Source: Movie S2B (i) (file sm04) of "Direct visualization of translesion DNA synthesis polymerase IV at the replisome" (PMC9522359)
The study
The authors rebuild the Escherichia coli replication machinery (replisome) from purified proteins in a flow cell and ask whether and how DNA polymerase IV, a translesion polymerase, affects it. There are no cells. Circular DNA templates with a single-stranded tail are anchored to glass by biotin-streptavidin. Replisomes are assembled with one nucleotide missing, unbound proteins are washed out, and a "Start" solution with all nucleotides, the β clamp, primase and SSB is flowed in.

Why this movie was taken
It is a cropped view of one molecule chosen for tracking DNA length over time. If it is panel (i), it is the control without polymerase IV; panels (ii) to (v) have 50 to 300 nM. Single greyscale panel, TIRF microscopy under continuous flow; SYTOX Orange stains double-stranded DNA. The printed clock, apparently in seconds, runs from 0.0 to 368.1. Scale bar 5 µm, equivalent to 17.5 kb of double-stranded DNA.

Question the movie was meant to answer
How does the stained DNA of a single molecule change over time, and how steady is any change?

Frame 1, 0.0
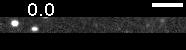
The system is a purified E. coli replisome working on a rolling circle. The DnaB helicase encircles the single-stranded tail and unwinds the circle, while Pol III, held by the β clamp, copies the circular strand. Each turn displaces more tail. Primase should prime that tail repeatedly so that Pol III can convert it to double-stranded Okazaki fragments, with SSB covering any gaps. Because the tail is tethered to the glass, flow should stretch the product into a line with the circle and replisome at its free end. SYTOX Orange reports only double-stranded DNA, so line length reads out leading- and lagging-strand synthesis together, at about 3.5 kb per µm. The experiment probes how steadily one replisome makes DNA, probably here without Pol IV.

No long product exists yet. Two molecules appear as compact bright spots, each about 1 µm across, with no stained strand running from either. This fits template circles whose replisomes are stalled for want of a nucleotide or have only just started. Extension of a kilobase or two would be lost within the blur of a spot, so the frame cannot separate these states, nor show which molecule, if either, carries an active replisome.

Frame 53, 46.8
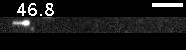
The replisome on the brighter molecule has begun rolling-circle synthesis. Its tethered end stays put while the compact bright end, probably the circle with the replisome, travels downstream on a thin stained strand. That strand must already be double-stranded, so lagging-strand synthesis is keeping up at this resolution. Little moved until about 23-27 s, then the head advanced about 1.8 µm, or 6 kb, by 46.8. The advance was uneven, roughly 200 bp/s at first and nearer 400 bp/s in the last 8 s. The quiet start may reflect arrival of the Start solution or slow initiation, and slack or gapped DNA straightening under growing drag could exaggerate the early acceleration.

The dimmer neighbour also made DNA for a short time. It lengthened by about 0.5 µm, or 1.5-2 kb, between roughly 20 and 30 s, and its total signal rose by about half. It shrank back to a compact spot at 39.6-41.4, then lost more than 80% of its signal within about 2 s, leaving a faint remnant at its upstream, tethered end. DNA breakage, possibly dye-sensitized, with the circle washed away fits best; a replisome merely falling off would leave the stained DNA behind.

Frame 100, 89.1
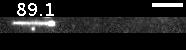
The same replisome keeps copying its circle without falling off. The tether holds still while the bright downstream end, probably circle plus replisome, moves about 4.2 µm farther. That is roughly 15 kb in 42 s, about 350 bp/s on average. The product never shortens, and stained DNA spans tether to head, so Okazaki fragment synthesis has left no resolvable gap. The pace is uneven: about 300 bp/s to 54.0, near 650 to 61.2, about 220 until 74.7, near 500 to 81.9, then only 100-200. Changes in replisome speed or brief pauses could cause this, but fluctuating stretch of the DNA or delayed lagging-strand filling could mimic it. If this is the control, Pol IV is not needed to explain it.

The strand's brightening at 88-90 s says nothing about stretching or gap filling, because the empty background rises by about half in the same two seconds; illumination or exposure probably changed. The neighbour's remnant brightened earlier, between about 48 and 67 s, without extending, and has regained roughly half of its former signal. Part of its dimming was therefore reversible, perhaps through movement in the TIRF field, but a lasting loss remains and still fits breakage.

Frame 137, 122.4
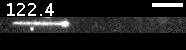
The replisome keeps working on the same circle but first slows almost to a standstill, then speeds up again. The head advances about 2.2 µm, or 7-8 kb, in 33 s. That averages about 230 bp/s, against 350 before, and brings the product to roughly 29 kb. From 89.1 to about 103 it gains no more than 0.5-0.8 kb, close to measurement error, extending the slow spell that had just begun. Growth then returns unevenly at 100-300 bp/s until 117.0, and the last 5 s add about 3.5 kb, near 650 bp/s.

Because growth resumes from the same head, the near-pause was reversible. A transient stall or a swap among the polymerase cores of one holoenzyme could explain it; exchange with free Pol III is unlikely after the wash. Other E. coli rolling-circle assays also show spontaneous pauses, about 18 in 307 kb of product [PMC10123100]. The final burst is close to reported E. coli replisome speeds, over 600 bp/s at 37°C [PMC4041431], but the strand just behind the head looks thinner then, so stretching or release of compact DNA at the head may contribute. Stained DNA still reaches the head, with no resolvable gap. The neighbour remains a compact spot without extending.

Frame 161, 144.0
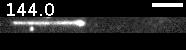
The replisome has stayed engaged and moved into a faster stretch. The head gains about 2.6 µm, or 9 kb, in 21.6 s, averaging roughly 420 bp/s against 230 before, for a product near 39 kb. The earlier burst carries on at about 700 bp/s until 126.0, then growth eases to 200-350 bp/s until 133.2 and recovers to about 350-500, with no standstill. The burst's gain is never given back, so a passing stretch of the DNA is now a weaker explanation for it. Real synthesis probably dominates, though irreversible release of slack or filling of gaps could still add to it.

The head alternates between elongated and rounder shapes. Besides the circle, it probably contains newly made DNA that is loosely coiled, since flow tension is lowest at a free end. Stained DNA remains continuous, so lagging-strand synthesis still keeps up at this resolution. The neighbour stays compact without extending.

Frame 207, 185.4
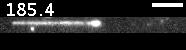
The replisome's product stops lengthening a second time and then extends again in one abrupt step. Its head advances about 2.6 µm (9 kb) in 41 s, averaging roughly 220 bp/s, for a product near 47 kb. Growth runs at about 270 bp/s until 157.5 and stops within measurement error until 180.9. The head then leaps about 1.4 µm, or 5 kb, by 183.6, and moves little more by 185.4.

That leap is equivalent to about 1,800 bp/s, far beyond Pol III, so most of it must be release of DNA that was already made or unwound. The head swells and brightens during roughly 177-181 s without moving, which suggests that DNA gathered there just before it pulled out. Synthesis therefore probably resumed, at least partly, before the visible restart, and the apparent pause of about 23 s may overstate the time the replisome was stalled. The head's saturated signal prevents an exact account.

The leap leaves a locally weak stretch behind the head, still dim at 185.4. It could be thinly stretched duplex, DNA lifted in the TIRF field or a single-stranded gap awaiting an Okazaki fragment. The neighbour remains unextended.

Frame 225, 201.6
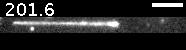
The replisome holds one of its fastest stretches so far and stays engaged with the same circle. Its head advances about 2.8 µm, or 10 kb, in 16 s, averaging roughly 610 bp/s against 220 before, for a product near 57 kb. It barely moves until 189.0, then gains about 2.5-3 kb by 190.8 and continues at roughly 600 bp/s to 201.6.

The 190.8 jump is faster than the usual Pol III pace and probably includes release of DNA coiled in the head or stuck to the glass. The sustained growth afterwards is better explained by real synthesis, although catching up after the pause could still contribute.

The strand dims along much of its length around 188-194, as does the neighbour by 193.5, and both recover, so that fading is probably a shared focus or TIRF change. The weak stretch left by the 181-184 s leap is different: it stays at one place on the strand in sharp frames while the head moves away, and brightens at about 195-199. Late filling of a lagging-strand gap fits, as does DNA settling back toward the glass. By 201.6 stained DNA is continuous to the head.

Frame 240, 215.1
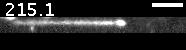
The replisome drops back from its fast stretch to a moderate pace but keeps copying the same circle. Its head advances about 1.2 µm, or roughly 4 kb, in 13.5 s, averaging near 310 bp/s against about 610 before, for a product of about 61 kb. Growth comes in small, uneven gains with no clear standstill. The gain made in the fast stretch is not lost, so that DNA was not just transiently overstretched. The slowdown could reflect a real change in replisome speed, or the end of any catching up after the last pause. A narrow weak site also appears just behind the head from about 210 s.

A second replicating molecule comes into view, with its strand mostly outside the crop. From about 208 s its bright head travels downstream along the edge, reaching the tracked molecule's tether by 215.1 and trailing a stained strand. It covers about 2 µm in 7 s, fast enough that some DNA motion probably adds to synthesis.

The strand blurs and dims at 208.8, partly recovers, then fades again near its tether by 215.1, when the neighbouring unextended molecule also dims and smears. A focus or illumination change explains this better than lost double-stranded DNA.

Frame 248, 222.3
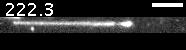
The replisome speeds up again on the same circle, and the poorly stained site just behind it widens. The head advances about 1.1 µm, or 3.5-4 kb, in 7 s, averaging near 530 bp/s, for a product of about 65 kb. Growth runs at 300-400 bp/s until 219.6, then gains 1.5-2 kb by 221.4. That step is short enough that release of coiled DNA from the head may contribute.

The bright strand's downstream end hardly moves while the head pulls away, so the narrow notch seen at about 213 s widens to about 0.5 µm, equivalent to 1.5-2 kb of duplex. A lagging-strand gap, with SSB-covered tail awaiting an Okazaki fragment, is plausible because the site keeps its place on the strand. Thinly stretched duplex, or DNA lifted partly out of the TIRF field, could look similar. Later filling at this site would favour a gap without proving it.

The strand near the tether and the unextended neighbour have both sharpened again, supporting an optical cause for their earlier fading, but not readily explaining this local dimming. The second growing molecule's head moves on as well, passing the tracked tether with its stained strand behind it.

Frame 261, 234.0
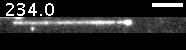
The replisome makes almost no net progress over these 12 s, so the product stays near 65 kb. The head moves back and forth by up to about 0.4 µm (1-1.5 kb), probably from thermal motion and changing tension at the free end. This is a third near-standstill, shorter so far than those at about 90-103 and 157-181 s. A stalled polymerase is possible, as is growth hidden within the coiled head, but the head has not come off. The second molecule slows at about the same time, gaining only about 0.5 µm here, or roughly 150 bp/s. A shared change in supply or flow is therefore possible, though two molecules cannot show it.

The weakly stained site behind the head persists next to the same end of the bright strand, so it is a local feature of this DNA rather than a passing optical fade. It looks narrower by 234.0, with a thin stained segment between it and a more compact head. Partial filling by lagging-strand synthesis could do this, but so could duplex drawn out of the elongated head. An SSB-covered gap therefore remains plausible, not established. If it is one, most of it has waited longer than a polymerase would need to fill 1-2 kb.

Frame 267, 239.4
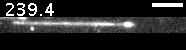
The replisome stays paused, with the head still attached and no net advance over these 5 s. The product remains near 65 kb, and the stall has now lasted about 17 s, close to the earlier long ones. The head and downstream strand swing sideways by about 0.3-0.4 µm near the end, while the tether and the unextended neighbour stay put. The DNA is therefore free to move, so sticking to the glass is a weaker explanation for this pause. A stalled polymerase, or growth hidden in the coiled head, remains possible.

The weakly stained site persists beside the same end of the bright strand. The stained segment between it and the head fades and returns, and is faint again at 239.4 as the head elongates. The narrowing at 234.0 was therefore not stable and should not count as filling. Duplex shifting in and out of the head or TIRF field explains the flicker better, while the lasting dimness still allows an SSB-covered gap.

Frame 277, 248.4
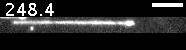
The replisome is still paused, and at about 26 s this is now the longest near-standstill so far. The head wavers back and forth by about 0.2-0.3 µm and ends at most 0.2 µm farther downstream, within measurement error, so the product stays near 65 kb. It also swings sideways with the downstream strand, so the DNA remains free in the flow. The circle is still attached, but that does not show that the same polymerase, or even an active replisome, remains on it. A persistent stall or slow replacement fits, as does growth hidden in the coiled head.

The stained segment just behind the head is patchy until 246.6, then brighter and more continuous at 248.4, leaving only a narrow notch at the old dim site. Lagging-strand filling could do this, but the whole strand sharpens at the same moment, so better focus or straighter DNA explains it as well. The segment has brightened and faded before, so only lasting recovery would favour filling.

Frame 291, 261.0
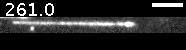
The replisome makes no net progress, so the product stays near 65 kb and the standstill now lasts about 39 s, by far the longest in this run. The head only wavers by about 0.2-0.3 µm and finishes where it began. The duplex neither shortens nor breaks, and the circle is still attached. This could be a long stall or the end of synthesis; only renewed growth would show that a working replisome remains. The listed Start solution contains no Pol III, so a lost polymerase is unlikely to be replaced, though a swap among cores within the same holoenzyme is possible. In a similar flow-cell assay, replication was taken to stop when an essential replisome component dissociates and is washed away [PMC4041431].

The weakly stained site reopens by 250.2, partly fades and returns, and is still there at 261.0, so the recovery at 248.4 was not lasting filling. An SSB-covered gap left behind the fork could persist for want of free polymerase, but locally lifted or thinly stretched duplex is not excluded.

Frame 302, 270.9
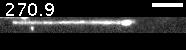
The replisome still adds no measurable DNA, and the standstill now lasts about 49 s. The head moves about 0.3-0.4 µm downstream by 264.6, then falls back by roughly 0.9 µm by 269.1, ending near 0.5 µm short of its position at 261.0. That would equal 1.5-2 kb, but loss of DNA is unlikely: the tether holds, the strand stays joined to the head, and a faint tip ahead of the bright clump at 270.9 still reaches the former front. Slackening and recoiling of duplex at the low-tension free end fits better, so extension here can change without synthesis. It also means that the brightest part of the head may not always mark the circle and replisome.

The segment between the bright strand and head shortens as the head recoils, leaving only a narrow notch at 270.9. Because no advance accompanies this, duplex gathering into the head explains it more readily than filling of an SSB-covered gap.

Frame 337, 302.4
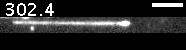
The replisome still adds no measurable DNA, and after about 80 s without net advance, synthesis has probably ended. The head wavers within about 0.4-0.5 µm and finishes at most 0.3 µm nearer the tether than at 270.9. This standstill is now several times longer than the earlier pauses. A stall that no polymerase rescues, or loss of the helicase or holoenzyme after roughly 65 kb, would both fit. Free replacements were washed out, but the stain cannot show which proteins remain.

The recoil seen at 269-271 has not reversed, so it was a lasting rearrangement rather than a brief slackening. Duplex gathered into the head could explain it, because the strand stays intact and tethered. The weakly stained site is now only a slight narrowing. Filling an SSB-covered gap should not shorten the molecule, so gathering remains the better explanation. At 291.6 the downstream third dims and blurs while the neighbour stays sharp, then recovers by 297.0, which suggests DNA motion rather than new gaps.

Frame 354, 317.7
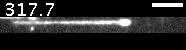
The replisome on the tracked circle still adds no measurable length, and the standstill now lasts about 95 s. The head wavers by roughly 0.2-0.4 µm and ends within error of its 302.4 position, so the recoil seen at 269-271 has still not reversed. The strand stays unbroken and tethered. The head becomes rounder and fuller from about 305 s, and its measured signal rises by about a tenth while the rest of the strand and the background do not. The strand behind has not drawn in, so more recoiling is not an obvious source. Slow hidden synthesis feeding the coil is possible, but spreading of a saturated head could also raise its measured signal.

The second molecule, whose bright head runs along the crop edge with a stained strand behind it, extends again by about 1 µm, mostly between 305 and 310 s, after some 60 s of slow growth. About 3-4 kb in 15 s fits active synthesis, although the step itself may include DNA motion. The solution therefore probably still supports replication, and the arrest of visible length is particular to the tracked molecule.

The strand dims near its tether at 317.7, as does the unextended neighbour slightly, so DNA loss is unlikely.

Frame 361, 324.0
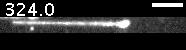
The replisome on the tracked circle still adds no measurable length, and the standstill now exceeds 100 s, so visible extension of this molecule has most likely ended. The head wavers by up to about 0.5 µm along the flow and swings sideways, ending within error of its 317.7 position. The DNA therefore remains tethered and mobile. Its head stays fuller than it was before 305 s, so some hidden synthesis cannot be excluded.

The weakly stained site just behind the head briefly reopens at 319.5-320.4, as the front of the head reaches slightly farther downstream, then closes by 322.2 as the head settles back. Duplex shifting into and out of the head explains this better than lagging-strand filling, which should not undo itself. A small SSB-covered gap could still be hidden there.

The second molecule's head changes shape from frame to frame but gains about 0.3 µm, or 1 kb, which fits slow continued growth and is close to its wander. The strand near the tether brightens again, consistent with its fading at 317.7 being optical rather than DNA loss.

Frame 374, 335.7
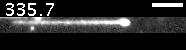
The replisome on the tracked circle still adds no measurable length, and the standstill is now about 113 s. The head's front drifts up to 0.3-0.4 µm downstream by 332.1, then falls back to within error of its 324.0 position. That reversal fits thermal motion and changing tension at the free end, not 1 kb of renewed copying. The tether holds and the duplex stays unbroken. Loss of a working helicase or holoenzyme, or an unrescued stall, remains the likely cause, though the stain cannot distinguish them.

The second molecule's head moves back and forth by up to about 0.6 µm, and near the end it swings closer to the tracked strand. These quick jumps are too fast for Pol III and reflect DNA motion. Beneath them its average position moves about 0.7 µm farther downstream, or 2-2.5 kb in 12 s, which fits synthesis at about 200 bp/s.

Stained DNA joins the tracked head smoothly at 335.7, with no resolvable gap. The strand fades near its tether, probably from DNA movement or focus rather than loss, since the head stays anchored.

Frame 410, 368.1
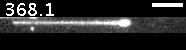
The replisome on the tracked circle adds no measurable length through the end of the movie. The head wavers by about 0.5 µm and finishes where it was at 335.7. The standstill has lasted roughly 145 s, many times longer than the pauses it recovered from, so synthesis has probably ended. The unbroken, tethered duplex excludes breakage as the cause, but helicase or holoenzyme loss and a permanent stall remain indistinguishable. The fuller head leaves a little hidden synthesis possible.

The neighbour dims at about 339-341 s and then recovers, so its fading was optical. The second molecule stops advancing near 338 s, and its head ends about 0.8 µm back upstream. That fits recoil or changing tension, as in the tracked molecule, and does not undo its earlier growth, because its stained strand stays in place behind the head.

Overall, the tracked molecule made roughly 65 kb between about 25 and 222 s, averaging near 330 bp/s pauses included. Growth was processive but uneven, then stopped. One molecule, with its panel only inferred, cannot show what Pol IV changes.

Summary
The replisome copies a tethered DNA circle repeatedly. DnaB helicase unwinds it, Pol III copies it, and the displaced tail is converted to duplex as Okazaki fragments. Flow stretches the product, and SYTOX Orange reveals its double-stranded length. Clear growth began at about 25 s. The bright head, probably circle plus replisome and coiled duplex, moved downstream while the tether held, reaching about 47 kb by 185 s and 65 kb by 222 s. Growth averaged near 330 bp/s. It nearly stopped at about 90-103 and 158-181 s. The second stop ended with a 5 kb leap in under 3 s, too fast for Pol III, so stored DNA was released. The fastest sustained stretch followed at about 189-202 s. The head made no lasting advance after about 225 s, and the product recoiled slightly at 269-271 s without breaking. Synthesis had probably ended, through a permanent stall or loss of helicase or holoenzyme. The head became fuller from about 305 s, however, so some hidden synthesis into a coil is not excluded. A second molecule, entering along the crop edge at about 208 s, also grew.

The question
This molecule's duplex lengthened processively but unsteadily, then stopped. The movie answers clearly for visible length: 0.0, 185.4 and 234.0 show growth, while 234.0, 302.4 and 368.1 show the plateau, with the head about 0.5 µm nearer the tether after the recoil. It answers only partly for replisome speed. Sustained rates ranged from about 200 to 700 bp/s around two reversible pauses, but changing tension, coiled DNA and delayed lagging-strand synthesis also alter length, so the shortest jumps are unreliable. The jump in brightness at 88-90 s is shared by the background and is not DNA synthesis. The movie cannot show what Pol IV does: it is one molecule and its panel is inferred. The Pol IV-free molecule in Movie S1B likewise grew to about 60 kb and stopped by roughly 215 s, so this behaviour does not require Pol IV.

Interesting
1. The head became fuller during the plateau, mainly at 305-325 s, well after the recoil, while the strand behind it neither dimmed nor drew in. Slow hidden synthesis therefore explains the gain better than recoiling, but spreading of a saturated head could also raise its signal. Confidence is low to moderate. Unsaturated imaging, measuring total fluorescence and changing flow, would separate them: only synthesis adds total signal.

2. A weakly stained site appeared behind the head at about 210 s, kept its place on the strand for some 100 s and faded out after about 320 s. A shorter-lived one followed the 181 s leap. In Movie S1B a similar fixed site lasts about 80 s and then brightens. These could be SSB-covered gaps filled late, or lifted or thinly stretched duplex. Confidence in gaps is low to moderate. Fluorescent SSB would test it, as would adding free Pol III to fill them.

3. Other molecules behaved differently. The neighbour made about 1.5-2 kb, recoiled, then lost most of its signal within about 2 s near 42 s, and only part returned; lower illumination would test dye-sensitized breakage. The second molecule grew fast until about 224 s, slowed when the tracked one stopped, then extended again at about 290-338 s. The tracked molecule's lasting arrest was therefore probably its own, although a shared change near 222 s is possible. The uncropped field would settle it.

